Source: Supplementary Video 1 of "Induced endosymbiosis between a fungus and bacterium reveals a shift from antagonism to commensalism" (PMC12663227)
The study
The authors use fluidic force microscopy (FluidFM), a hollow probe that punctures the cell and injects under pressure, to put the free-living bacterium Ralstonia pickettii into the cytosol of Rhizopus microsporus strain NH, a fungus that naturally has no endosymbiont. They then follow both partners within cells and across fungal generations.

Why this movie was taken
It follows one germling and the single bacterium injected into it, by time-lapse after injection. Germling walls were partly softened with cellulase and chitinase before injection, and germlings were then kept in recovery medium. Single panel: brightfield in grey, overlaid with the contrast-adjusted 2D projection of the mCherry z-stack in red; mCherry labels the bacteria. The broad dark bar entering from the top is probably the FluidFM probe (not labelled in the frames). The printed clock runs from 0 min to 16.15 h. Scale bar 20 µm.

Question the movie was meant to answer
What happens to the injected bacterium and to the fungal germling in the hours after injection?

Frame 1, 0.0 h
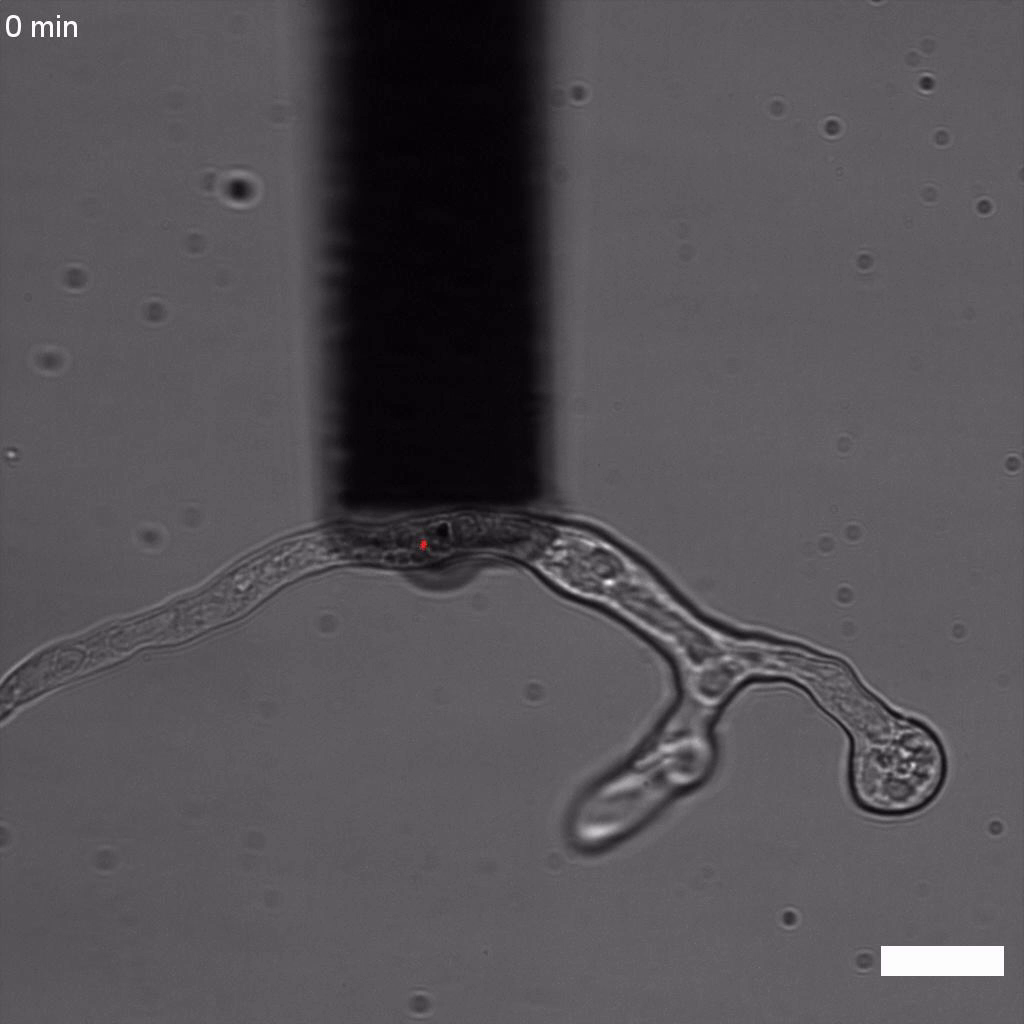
The germling is a young Rhizopus hypha: a rounded body, about 15 µm across and probably the swollen spore, has put out a branched germ tube about 8 µm wide that runs out of view at the far end. Rhizopus hyphae are typically coenocytic, with many nuclei sharing a largely undivided cytoplasm under turgor. They extend at their tips, where vesicles deliver new membrane and wall, and streaming carries organelles along the tube. A bacterium in that cytosol could therefore be carried far from where it entered.

This strain has no natural endosymbiont, and the injected bacterium is free-living, although another R. pickettii has been found living inside a clinical R. microsporus isolate (PMC8926845). The experiment thus asks whether the fungus can reseal its enzyme-softened wall and membrane and resume growth, and whether this bacterium persists, divides or is destroyed inside.

At 0 min the probable probe still lies against the hypha, and one compact mCherry focus, about the size of a single cell, sits within the hyphal outline beside a small dark wedge, probably the probe tip. Injection has therefore probably just happened, although a 2D projection cannot prove that the bacterium is in the cytosol. The hypha keeps its shape and granular, organelle-rich contents, with no obvious cytoplasmic leak or collapse, so it appears to have tolerated the puncture so far. One frame cannot show whether it is streaming or growing.

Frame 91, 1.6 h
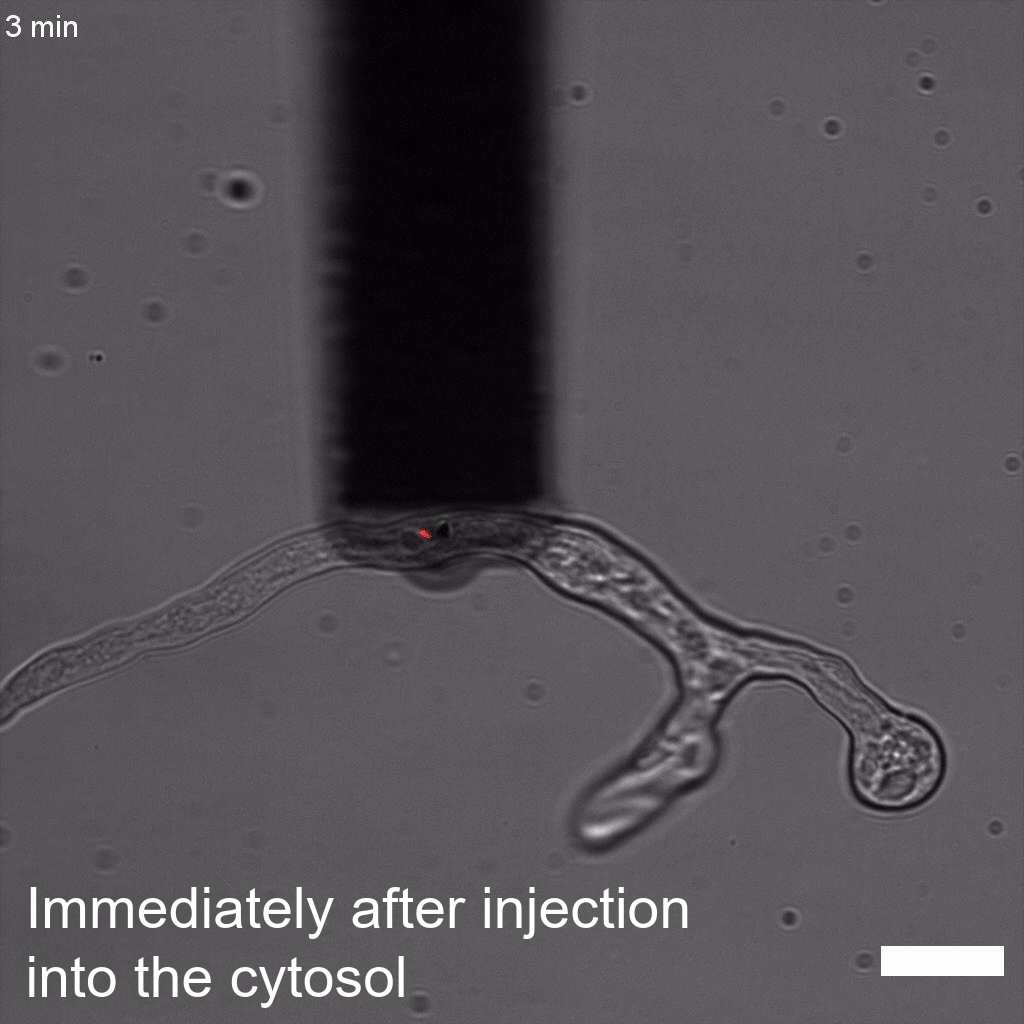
The hypha stays alive-looking and mobile inside during the first three minutes by the printed clock, and the injected bacterium turns within it. The mCherry-labelled cell, now clearly a short rod about 2 µm long, swings through several orientations yet shifts only about 2 µm, remaining beside the probable probe tip. It therefore seems suspended in fluid rather than stuck to wall or probe, which fits the caption's statement that it is in the cytosol, although a vacuole is not excluded. Jostling by organelles, local flow or Brownian motion could turn it; swimming is not needed. Its longer outline probably reflects its tilt, since minutes are too short to infer growth.

Around it, vacuole-like bodies and granules rearrange along the tube and in the rounded body, so the cytoplasm is still moving, though no strong stream sweeps the bacterium away. The hypha keeps its width without visible leakage, suggesting that turgor largely holds while the probe is still in place. Its visible branch tip has not measurably advanced.

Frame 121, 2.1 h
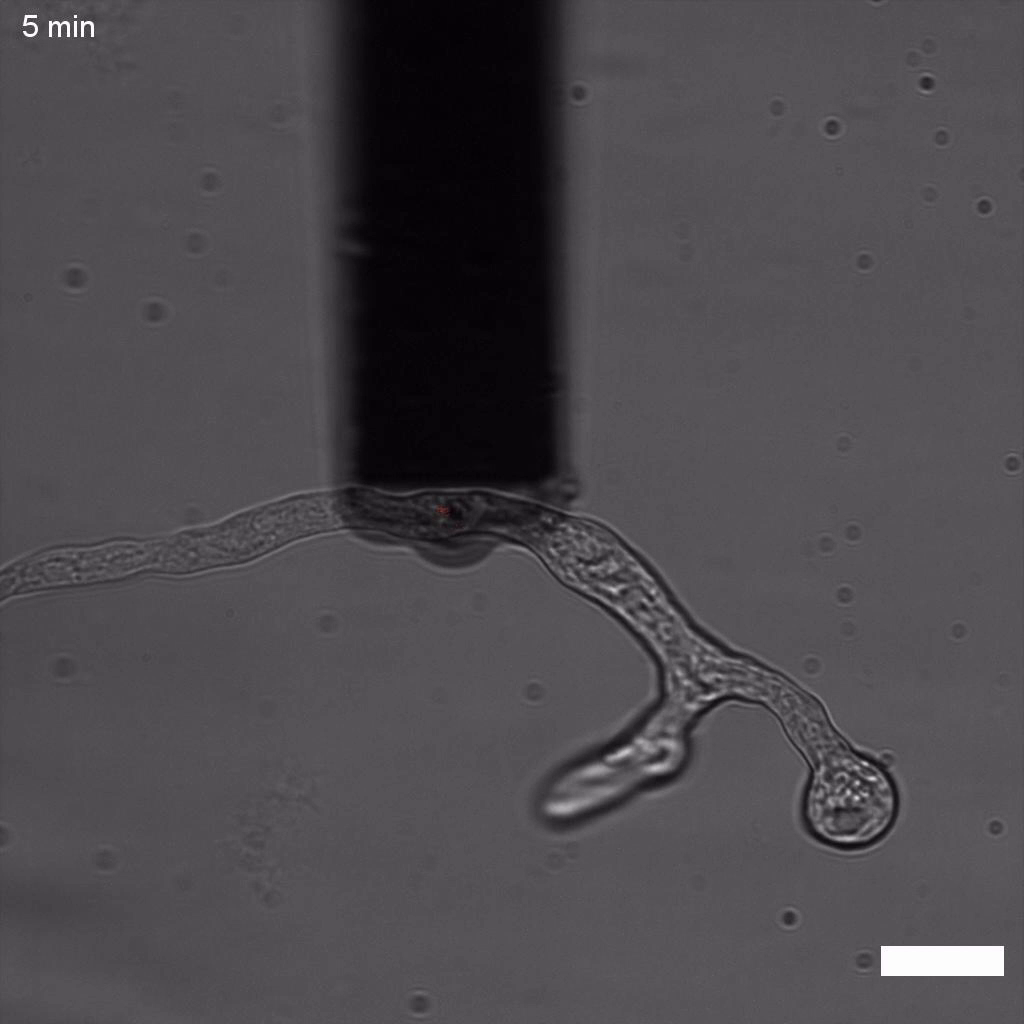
The germling as a whole has been moved with the probable probe, not grown. Between 3 and 5 min by the printed clock, its rounded body, branch and long tube pivot together by about 10° around the puncture site, which shifts by a few micrometres. In the published workflow for this kind of injection, the germling stays stuck to the probe and is lifted into a fresh dish of recovery medium after several minutes (PMC11560845). Such a transfer is the likeliest reason for this jump, so from here the fungus probably sits in new medium with the probe still in its wall. The branch has not measurably lengthened.

The injected bacterium still lies beside the blurred probe tip, within the hyphal outline, but its mCherry signal is faint and broken. A cell moving or leaving focus during the z-stack could explain this, as could different contrast scaling; lysis is possible but not shown.

The hypha keeps its width and dense, coarse contents through the move, arguing against major turgor loss. A small granular patch now in the medium was absent before the move and does not touch the hypha, so it more likely belongs to the new surroundings than to leakage.

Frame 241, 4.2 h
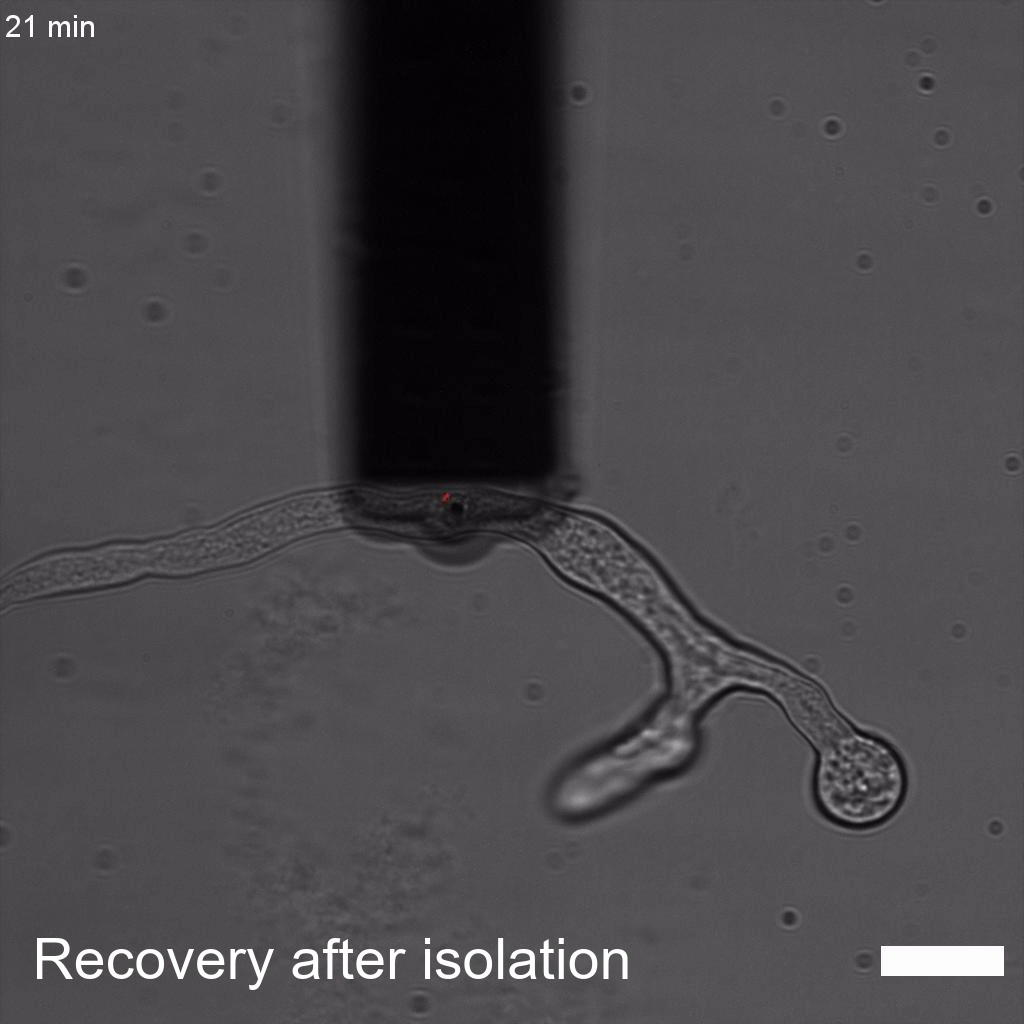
The germling is now, by its caption, recovering after isolation, and it appears to be in a stress pause: its interior reorganises while its visible branch tip does not advance over 16 minutes by the printed clock. Healthy Rhizopus tips can extend by many micrometres in that time, so growth here is probably arrested. By about 13 min, the coarse vacuole-like bodies in the tube and rounded body give way to a fine, even granularity that then persists. The change follows the move into recovery medium, so a response to the new osmotic conditions is a good candidate, alongside the puncture itself; vacuole fragmentation could do this, as other fungi show under stress, and a focus shift may contribute. The hypha keeps its broad outline, so there is no gross collapse. Granular clouds in the medium come and go, then settle nearby without visibly streaming from the puncture, so they are only weak evidence of leakage.

The mCherry-labelled bacterium is a compact rod about 2 µm long again by 6 min and stays beside the probe tip, reorienting without clear division, which argues against lysis at 5 min. The probe stays in the hypha throughout, holding the germling and perhaps plugging the hole.

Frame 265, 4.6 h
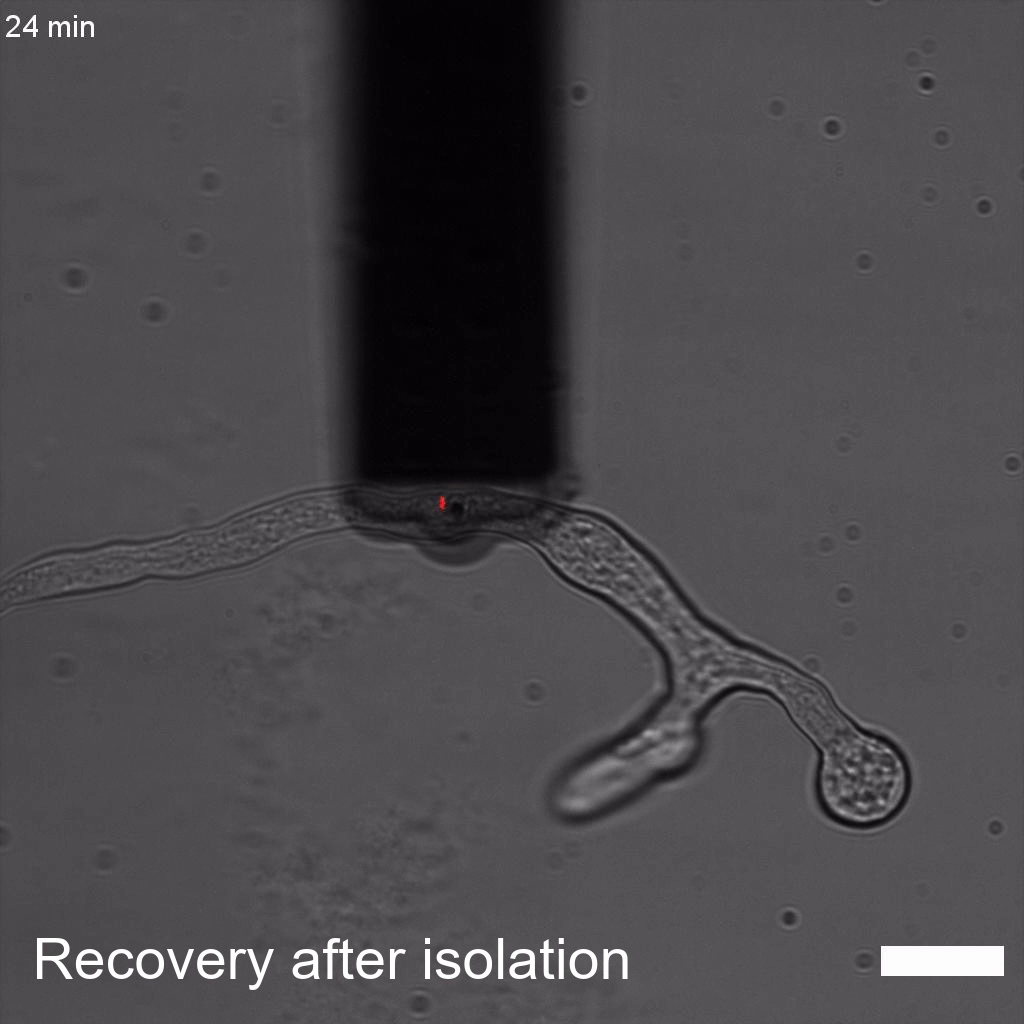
The germling is still in its pause, with a living-looking interior but no outgrowth. Its branch tip has not measurably advanced in three minutes by the printed clock. Granules along the tube and in the rounded body keep changing pattern from minute to minute, so the cytoplasm probably remains fluid. The body's contents look slightly coarser by 24 min, but a small focus change could explain that, so it is not yet evidence that vacuoles are re-forming.

The injected bacterium stays a single short rod beside the probe tip, swinging from oblique to nearly upright while shifting only about 1–2 µm. It is therefore neither rigidly anchored nor carried off by streaming, and probably sits in a quiet pocket near the puncture. Its brighter mCherry at 24 min more likely reflects orientation or focus than new protein.

The hypha keeps its width, and the granular clouds outside do not clearly grow, which weakens the case for continuing leakage. The puncture may be held closed by the probe itself, so resealing remains untested.

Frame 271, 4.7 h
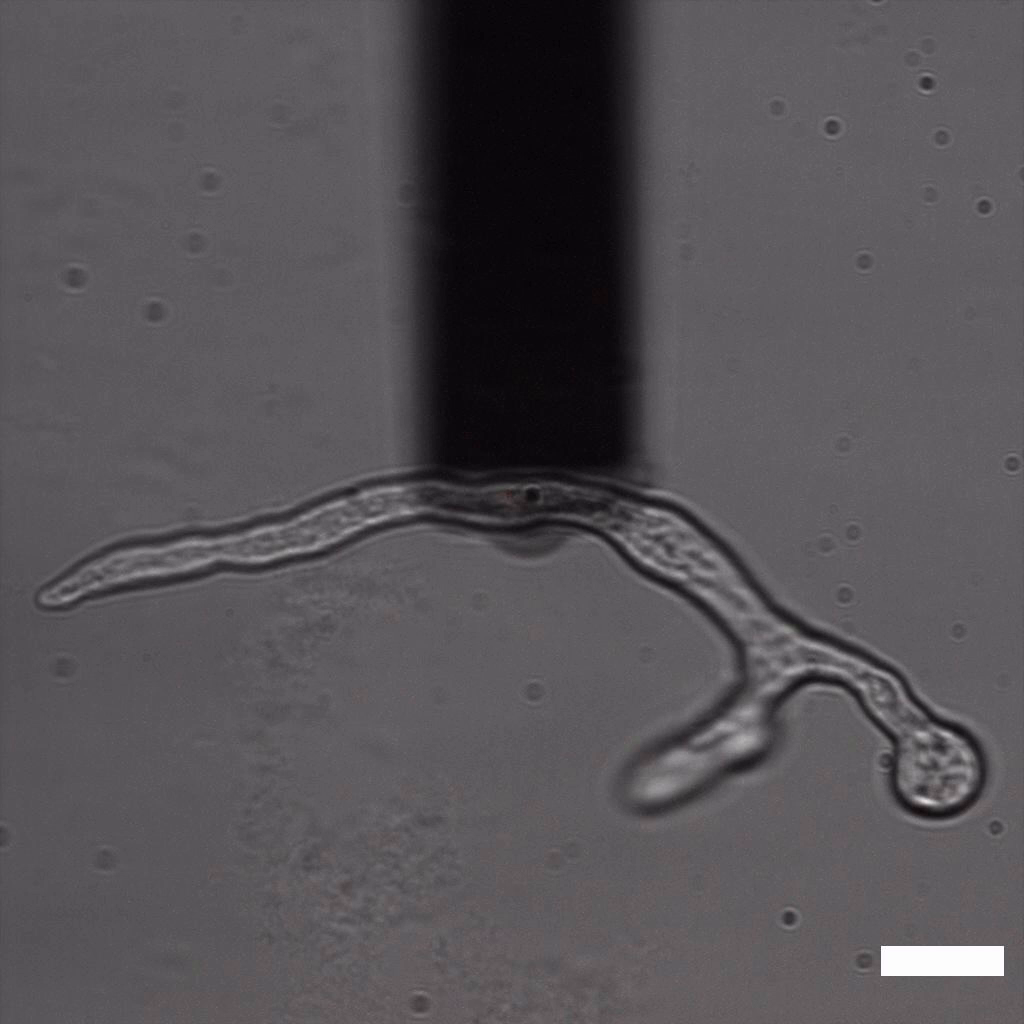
The germling is being carried again while still attached to the probable probe. Body, branch, tube and probe shift together by about 12 µm with little rotation, while the granular cloud in the medium stays nearly in place, so this is transport, not growth or streaming. The tube's far end comes into view only through this shift. It is a tapered, closed-looking tip, so the hypha is about 165 µm long with no obvious rupture at either visible tip. With no printed clock on this frame, elapsed time is uncertain.

The injected bacterium gives only a faint, broken mCherry signal beside the probe tip, inside the hypha. The hypha's thick outline shows that focus has changed, and reddish speckle elsewhere suggests altered contrast scaling. The signal also faded during the earlier move and later recovered, so loss or lysis is not indicated.

The hypha keeps its broad shape through the move, so turgor has probably not collapsed. Because focus has changed, the coarser contents cannot yet be read as vacuoles re-forming. Resealing without the probe is still untested.

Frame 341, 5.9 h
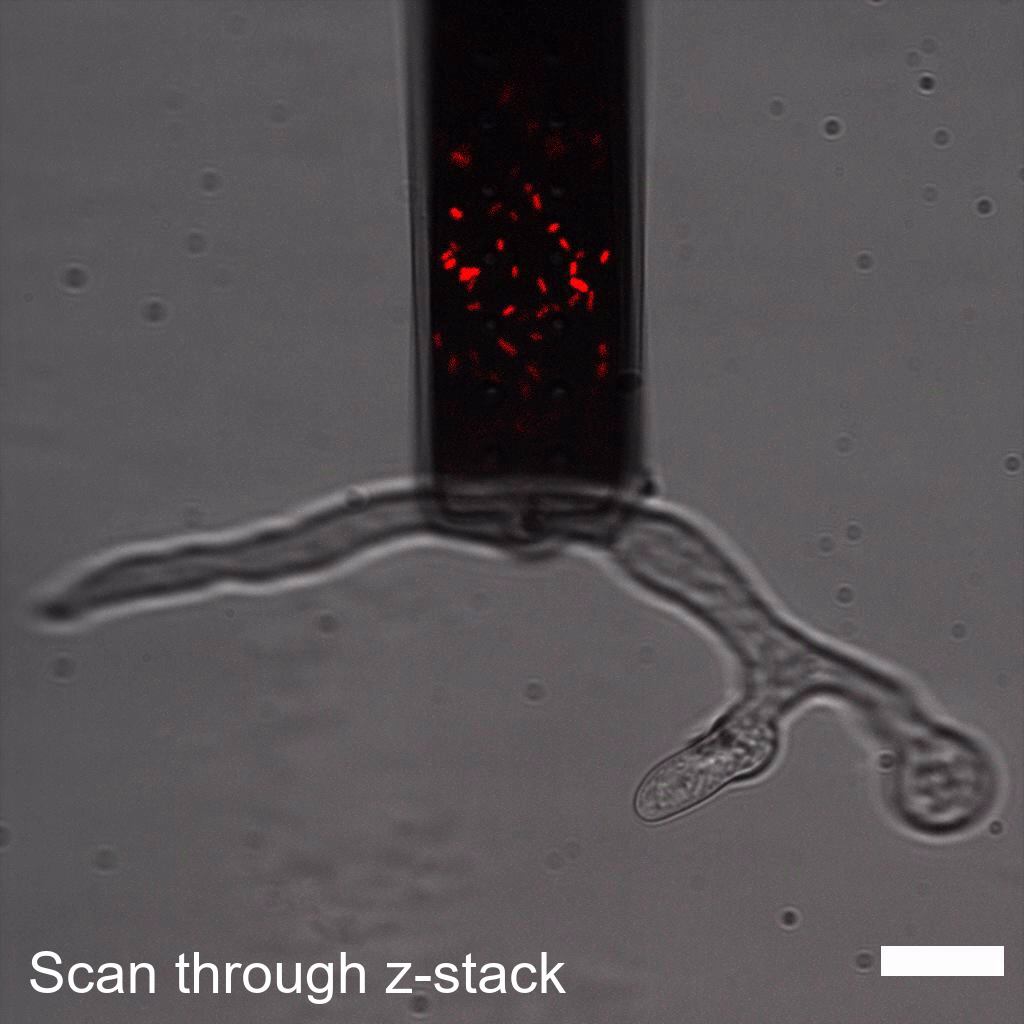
The germling and bacterium are not changing here: this is a focal scan through depth, not hours of development, so the many labelled rods are not offspring of the injected cell. They are the supply of R. pickettii inside the hollow probe, which confirms the bar's identity. Their sharp band shifts back along the probe as focus moves, as expected for a tilted cantilever.

The injected bacterium gives a small, irregular mCherry signal beside the probe tip in the planes where the hypha is sharp, then disappears before the probe's rods come into focus. This separates it in depth from the reservoir and supports a position inside the hypha, although cytosol and vacuole cannot be distinguished. Its broken outline probably reflects movement between slices, not division. Its faintness at 4.7 h was therefore probably focus.

The branch sharpens last, near the probe's level, so it slopes away from the main tube. Earlier flat measurements could have missed some growth there.

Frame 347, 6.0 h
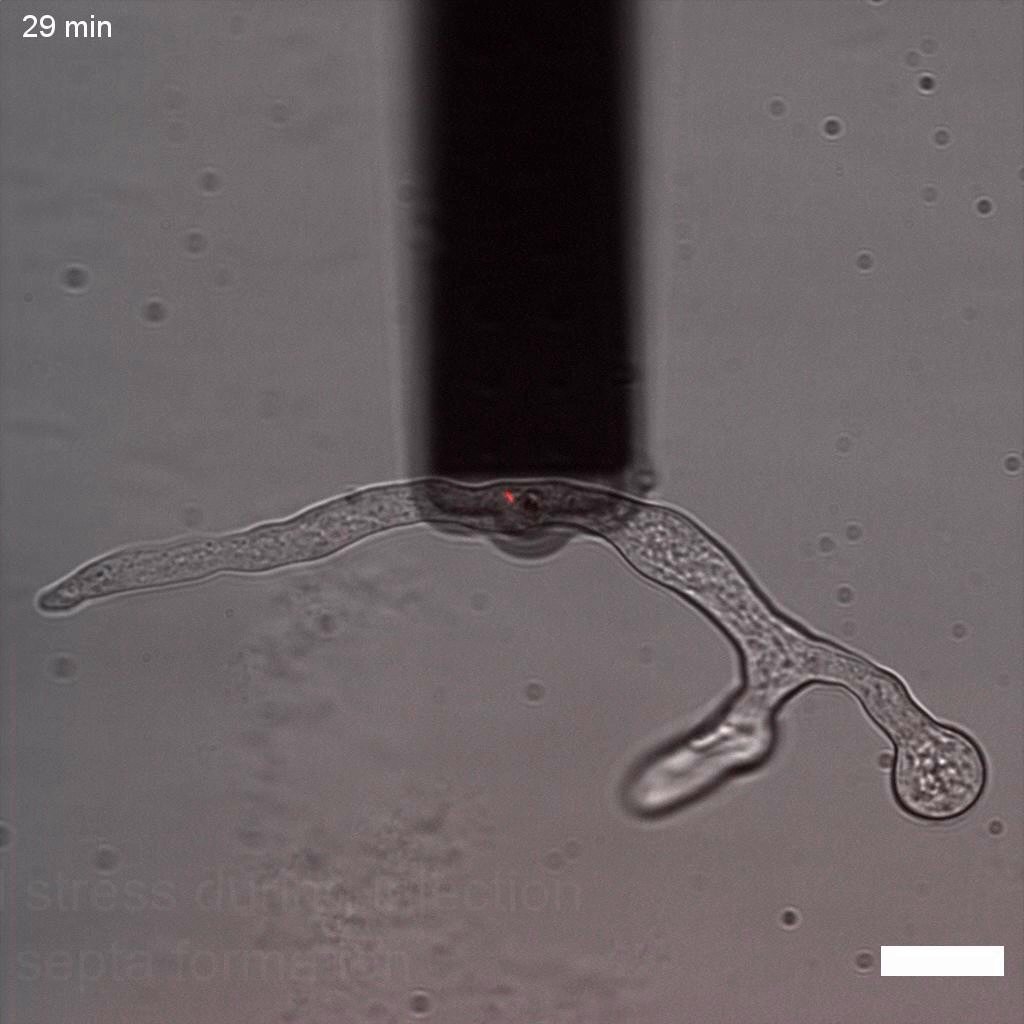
The germling is still paused at 29 min by the printed clock, with one bacterium beside the probe tip and no measurable extension of the main tube. The mCherry-labelled cell again appears as a single short rod within the hyphal outline, so its weak, broken signal in the focal scan did not mark loss. The rods in the probe are absent because this projection apparently leaves out their planes.

Hyphal contents remain dense, with coarse granules toward the rounded body and finer ones toward the far tip. This could reflect uneven organelle distribution or tube depth, so it does not establish compartments. A faint, fading caption mentions stress during injection and septa formation. Mucoralean hyphae are known to lay cross-walls that isolate damaged regions, but I cannot identify a septum here.

The granular cloud under the tube was already there at 21 min and has no visible link to the puncture, so leakage remains possible but unsupported. The rounded bulge at the puncture is unchanged since 0 min and came into focus with the probe's outline in the scan, so it is probably part of the probe, not extruded cytoplasm. Resealing is still untested.

